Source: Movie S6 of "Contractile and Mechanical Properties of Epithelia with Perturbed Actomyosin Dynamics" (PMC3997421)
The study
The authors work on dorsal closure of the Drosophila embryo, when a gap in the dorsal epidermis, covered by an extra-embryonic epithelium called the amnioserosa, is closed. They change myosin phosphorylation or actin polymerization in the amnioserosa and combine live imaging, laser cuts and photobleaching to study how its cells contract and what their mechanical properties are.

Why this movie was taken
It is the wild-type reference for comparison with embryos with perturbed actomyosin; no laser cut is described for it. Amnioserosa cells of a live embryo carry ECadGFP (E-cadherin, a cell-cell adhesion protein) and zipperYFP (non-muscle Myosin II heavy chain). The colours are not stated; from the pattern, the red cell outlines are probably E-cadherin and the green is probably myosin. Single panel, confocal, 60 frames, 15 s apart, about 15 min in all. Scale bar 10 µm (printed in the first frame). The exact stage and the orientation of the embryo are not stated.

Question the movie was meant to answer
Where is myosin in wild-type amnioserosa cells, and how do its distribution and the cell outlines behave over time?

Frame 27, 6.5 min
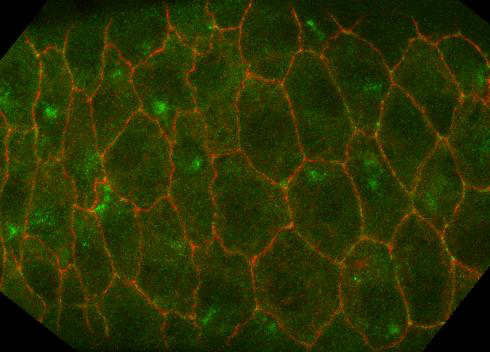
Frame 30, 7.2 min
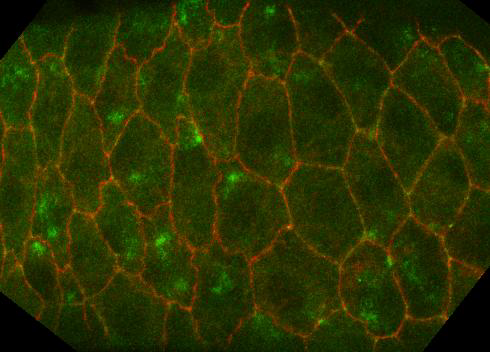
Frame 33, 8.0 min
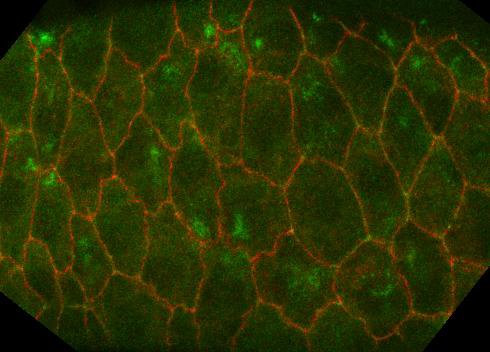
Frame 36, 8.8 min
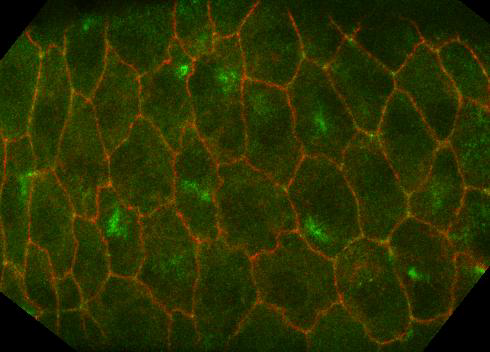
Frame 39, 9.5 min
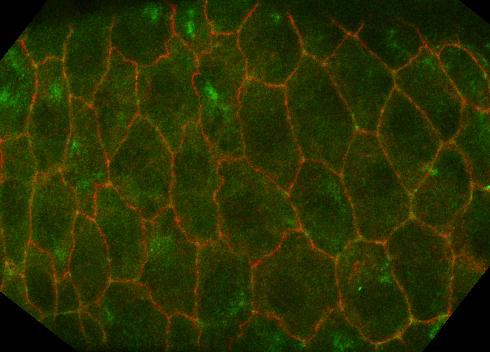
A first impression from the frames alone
One pulse leaves a step in a junction that lasts to the end of the movie. Seen: this corner is only bent at 3.5-5.5 min. It crumples at 5.8-6.2 as myosin condenses in the finger tip. From 6.5 min it holds an almost right-angled step of strong E-cadherin, still recognisable at about 14 min, although medial myosin nearby comes and goes and both cells change size. The notes followed the fold only to about 9.5 min and stressed reversibility. Inference: some pulses may reset junction shape plastically, for instance by local E-cadherin clustering, membrane storage or a changed vertex angle. Reversible area pulses would then coexist with lasting local remodelling.

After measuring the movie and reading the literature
A junction kink outlasts one pulse, but fluctuates
In the fly amnioserosa, one cell-cell border out of 55 traced stayed kinked for over six minutes after a myosin pulse, but it had been bent before, lost about two thirds of the new fold within about a minute, and grew deepest four minutes later, so that single pulse does not explain it.

During dorsal closure the amnioserosa pulses: myosin gathers on a cell's apical surface, pulls, and disperses. The first reader thought one pulse left a lasting step in the border between a finger-shaped cell and its left neighbour. The decisive tests of cause (laser cut, z-stack, endocytosis block) cannot be run on this movie, and the myosin-timing test came out negative. What follows is one border in one embryo.

The step is real. Tracing all 60 frames, with automatic agreement of r=0.97, gives a nearly straight line early (contour/chord 1.037) and a knee just after the pulse (1.140).

It is not a step set once and kept. The border was already bent at this site in 10 of 11 frames before the pulse (10-20), though not at 21-24. Afterwards the fold relaxed within about a minute to 1.075, reached its maximum at 10.5-11.75 min (1.215, almost 3 um deep), relaxed to 1.100, and sharpened again. The sharpest bend stayed at the same relative position in 26 of 26 frames from 28 to 53, but in only 2 of 7 at the end. Further myosin accumulations occurred beside the border, and an earlier one almost as strong left no kink. Myosin level did not predict deepening.

Something lasting remains. At equal vertex distance the border is straight before (1.04, 4 of 4 frames) and folded late (1.11-1.22, 14 of 14), although these late frames are worth only about five independent ones. It is the largest such rise of 54 borders at the reader's split, but second of 55 when split time is free, and one border straightens as much. E-cadherin density is at baseline when the kink is deepest, and wild-type E-cadherin recovers with a half-time of about 35 s (Fig. 6), so a lasting cluster is unlikely.

Residual folding is rare. It followed 2 of 15 pinches here, including this one; 5 of 46 in ctMLCK, none a clear step by eye; and 9 of 74 in DiaCA, unchecked. No second wild-type movie can test it.

The best reading, partly inferred, is a border with excess contour that folds and refolds as its neighbours change size. This fits Sumi 2018 (PMC6291457), where excess length makes ruffles, lowers recoil and is removed by endocytosis. What is left is the history of one fold. Source Figs 1, 5, 6 and S1 and the text read do not discuss it. A tilted junction is not excluded.

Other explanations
(a) The pulse at 5.8-6.5 min reset the junction by itself (15%). For: knee sharpens then; a residue remains at 7.25-8 min (1.075 against 1.04). Against: about two thirds of the rise is lost within about a minute; maximum 4-5 min later; frame-17 pulse left nothing.
(b) Lasting E-cadherin clustering (3%). Against: density is back to baseline when the kink is deepest; wild-type E-cadherin is mostly mobile, about 0.84, half-time about 35 s (source Fig. 6).
(c) Tilted junction or focus change (15%). Not testable in 2D frames; a crisp line argues mildly against it.
(d) Separate short border or hidden cell (3%). Against: no extra line meets the knee.
(e) Tracing noise (under 3%). Against: two tracings and four settings agree.
(f) Selection of an extreme among 55 fluctuating borders. It concerns significance and can hold together with the others. With the reader's split it is the largest matched-chord rise of 54 (0.056; next 0.031); with split time left free it is second of 55 (0.084; border 2-29 reaches 0.10 on 15 frames), and border 22-44 changes as much in the other direction (-0.11). So unusual, but not beyond selection.

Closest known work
Nearest: PMC6291457 (Sumi 2018; opened). Same tissue, E-cadherin label and chord/contour measure; wild-type straightness about 0.9-0.95; excess length appears as ruffles, ruffled borders recoil more slowly, and excess is removed by endocytosis. In the passages read it gives stage averages and stretch responses. What is left as new: the minute-by-minute history of one wild-type border whose fold relaxes and returns.

PMC10775355 (opened): straightness as tension proxy, recoil flat below about 0.93; the target's late values (0.81-0.93) lie there. No single-border history in the passages read.

PMC12724603 (opened): model in which pulses leave lasting junction shortening; theory, concerns length and not folds.

PMC4656187, PMC11500814: search abstracts only.

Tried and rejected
Lasting E-cadherin enrichment on the step or ledge: not found. Myosin level predicting deepening rate: not found. Pure chord shortening: insufficient. Uniqueness with free split time: not upheld, second of 55. Continuous pre-pulse weak point: not upheld at frames 21-24; constant position to the end: not upheld, 2 of 7 at 54-60. Rule that every pinch loses half its fold within 2 min: holds in 15 of 15 wild type and 46 of 46 ctMLCK, but 67 of 74 in DiaCA. ctMLCK repeats: rejected by eye. Three mistracked borders excluded. Genotype shape-memory comparison dropped because cell size differs.

